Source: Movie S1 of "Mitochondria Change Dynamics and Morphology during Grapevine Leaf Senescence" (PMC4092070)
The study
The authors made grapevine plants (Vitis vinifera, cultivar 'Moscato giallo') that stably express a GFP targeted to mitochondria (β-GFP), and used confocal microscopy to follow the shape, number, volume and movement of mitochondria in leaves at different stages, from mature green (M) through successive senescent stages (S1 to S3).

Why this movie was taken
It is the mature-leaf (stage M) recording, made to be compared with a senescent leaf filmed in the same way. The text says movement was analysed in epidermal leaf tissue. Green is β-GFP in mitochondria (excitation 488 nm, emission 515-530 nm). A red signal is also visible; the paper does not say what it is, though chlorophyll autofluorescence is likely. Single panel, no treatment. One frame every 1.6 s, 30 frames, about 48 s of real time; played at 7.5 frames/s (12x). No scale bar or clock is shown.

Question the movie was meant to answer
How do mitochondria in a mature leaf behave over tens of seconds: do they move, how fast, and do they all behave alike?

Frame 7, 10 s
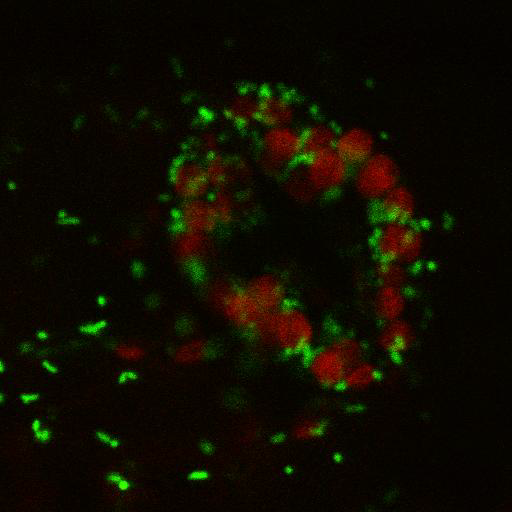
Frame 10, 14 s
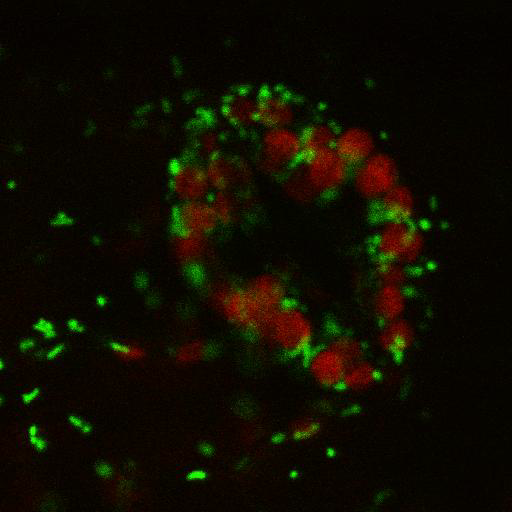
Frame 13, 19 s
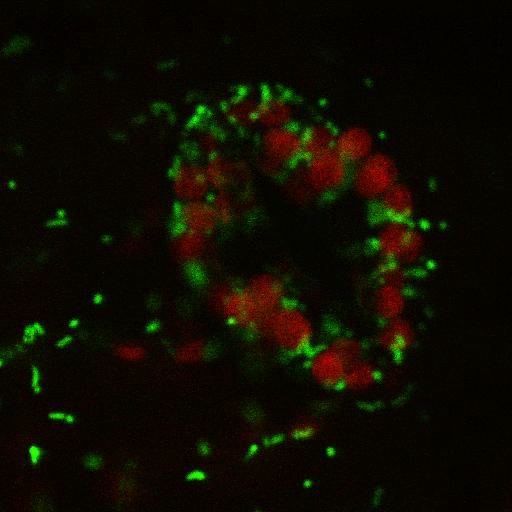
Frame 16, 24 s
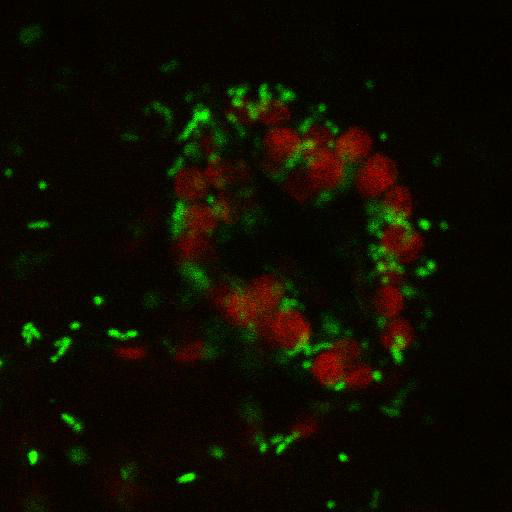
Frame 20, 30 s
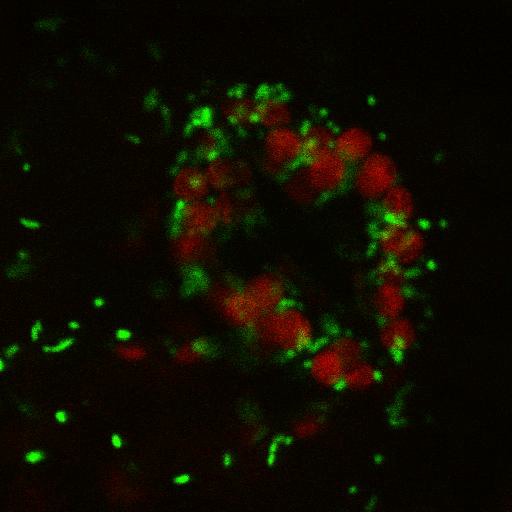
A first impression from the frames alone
A mitochondrion appears to reverse along its own path. Seen: this rod is nearly still until about 10 s, advances along its long axis until about 19-21 s, then moves part of the way back along roughly the same line by 24 s and stops. The nearby parked dot does not shift, so stage drift or whole-cytoplasm flow is unlikely. Known: plant myosin XI moves one way on a given actin filament. Inference: reversal on one line could mean antiparallel filaments, recoil of an elastic tether to ER or membrane, or buckling or sliding of the track. The earlier notes report only the advance.

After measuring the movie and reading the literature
A leaf mitochondrion backs up along its path
In a mature grapevine leaf, one rod-shaped mitochondrion slides forward for about 11 seconds, slips back about a quarter of the way along its own track in three seconds and then nearly stops, an ordinary kind of reversal already described for plant mitochondria.

What cannot be settled comes first: the cause. Actin and ER are not labelled, no cytoskeletal inhibitor was used, and the return spans only two time steps.

What is seen: one two-lobed mitochondrion beside the stomatal ring reverses. It can be recognised in every frame 5-19 by its bar-and-bead shape, and its length and area hardly change. It lies almost still until about 10 s, then slides lengthwise about 53 px by 20.8 s in uneven steps, slowing to almost nothing. Over the next 3.2 s it goes back about 12 px, roughly a quarter of the way. The bar stays within 1.5 px of its outward path and the bead within 2.8 px. Both lobes shift about 12 px, with a 27 degree turn added, so this is backward travel and not a swing about a fixed point. Plastids drift by no more than 0.25 px and a parked neighbour holds to about 1 px. Two corrections to the first reader: the rod turns as it returns, and it creeps forward again by a few pixels before apparently tilting end-on at 30 s (the tilt is inferred).

It is not a one-off. In the sparse area of this movie, 4 of 6 distinct candidates, this rod included, go out and come back on inspection, though not all along one line. In the hydroponic control movie 2 of 5 candidates do. In the senescent movie 0 of 2 hold up, but few mitochondria move there; the treated movie drifts and could not be judged. I claim no rates and no difference between stages.

Slowing, a short return and a small rebound would suit recoil on an elastic link. But the two return steps (7.4 and 5.1 px) differ less than ordinary advance steps do. I also tested whether a neighbour leaving in the same interval means anything: something in this area moves in 26 of 29 intervals, so it does not. Ordinary switching of filament or motor remains at least as likely.

The paper plots speeds (Figs 4A, 5H) and overlaid tracks (Fig. 4B-C) but does not mention reversal. The behaviour is known: in Arabidopsis root hairs, 11 mitochondria reversed on straight actin cables and 12 with no obvious cable in a 16 s recording. ER attachment of plant mitochondria is also known. What remains is a familiar behaviour in another species and tissue.

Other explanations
1. Elastic recoil on a tether (ER or membrane), about 0.35. For: slows to a stall before turning (10.7, 3.3, 1.3 px), short return, second step smaller (7.4 then 5.1 px), then a small forward rebound; plant mitochondria are physically attached to ER. Against: two points cannot tell decay from constant speed; the advance itself also had steps varying from 5.5 to 15.8 px, so 7.4 versus 5.1 px is within ordinary variation; no tether is imaged. Not testable here.
2. Release of a link to a neighbouring rod, about 0.03. For: a neighbour leaves between frames 14 and 15, the interval of the turn. Tested and came out against: at least one object in this area moves 8 px or more in 26 of 29 intervals, mean 2.1 movers (count includes this rod), so such a coincidence is expected by chance.
3. Track bending or strand movement, about 0.1. For: the rod's angle goes from about 35 to 10 and back to 40 degrees. Against: the parked dot does not shift and the neighbour goes another way.
4. Rotation or tilt about a fixed centre: rejected, both lobes translate about 12 px. Tilt may explain frames 20-21 only.
5. Identity swap: rejected, shape and length constant.
6. Stage drift or whole-cell flow: rejected.

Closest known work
Nearest: PMC3953408 (opened). Arabidopsis root hairs, mitochondria and F-actin imaged together; in 16 s, 11 mitochondria reversed on straight F-actin cables, 12 reversed with no obvious bundle, 19 turned on loops. Same behaviour; differs in species, cell type and in having actin labelled. What is left as new is only the species and tissue.
PMC7935954 (opened): Arabidopsis mesophyll; separates directional motion (F-actin dependent, low angle change) from wiggling (slow, high angle change). Reversal along a line not singled out in the passages read.
PMC7125145 (opened): optical tweezers in tobacco epidermis; ER follows 78% of trapped mitochondria. A tether is possible; no spontaneous recoil in the passages read.
PMC5853478 (opened): ER-Golgi tethering, a different organelle; no recoil passage found.
PMC13680970 and PMC13012880 (opened): organelle motility in plant cells; reversals not described in the passages found.

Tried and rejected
Drift, rotation about a fixed centre, identity swap and splicing were tested and rejected. The shared-link idea was tested against the background rate of moves and dropped. An automated census flagged 13 of 65 mobile tracks in S1 (7 of 31 in the sparse area, two of them this same rod), 2 of 5 in S2, 5 of 34 in S3 and 7 of 26 in S4. It recovers this event, but by eye only 4 of 6 distinct candidates in the sparse S1 area, 0 of 2 in S2 and 2 of 5 in S3 are clear; the rest are blur, merging, rotation or saturation. So the fractions are not used as rates, and no mature-versus-senescent comparison is claimed. The other S1 candidates, in and around the ring, were not inspected. A faint spot beside the rod in frames 15-18 was too dim to interpret. The fit at frame 7 split the rod differently (bar length 15.2); the segmented centroid is used there. The first script failed on a type error.

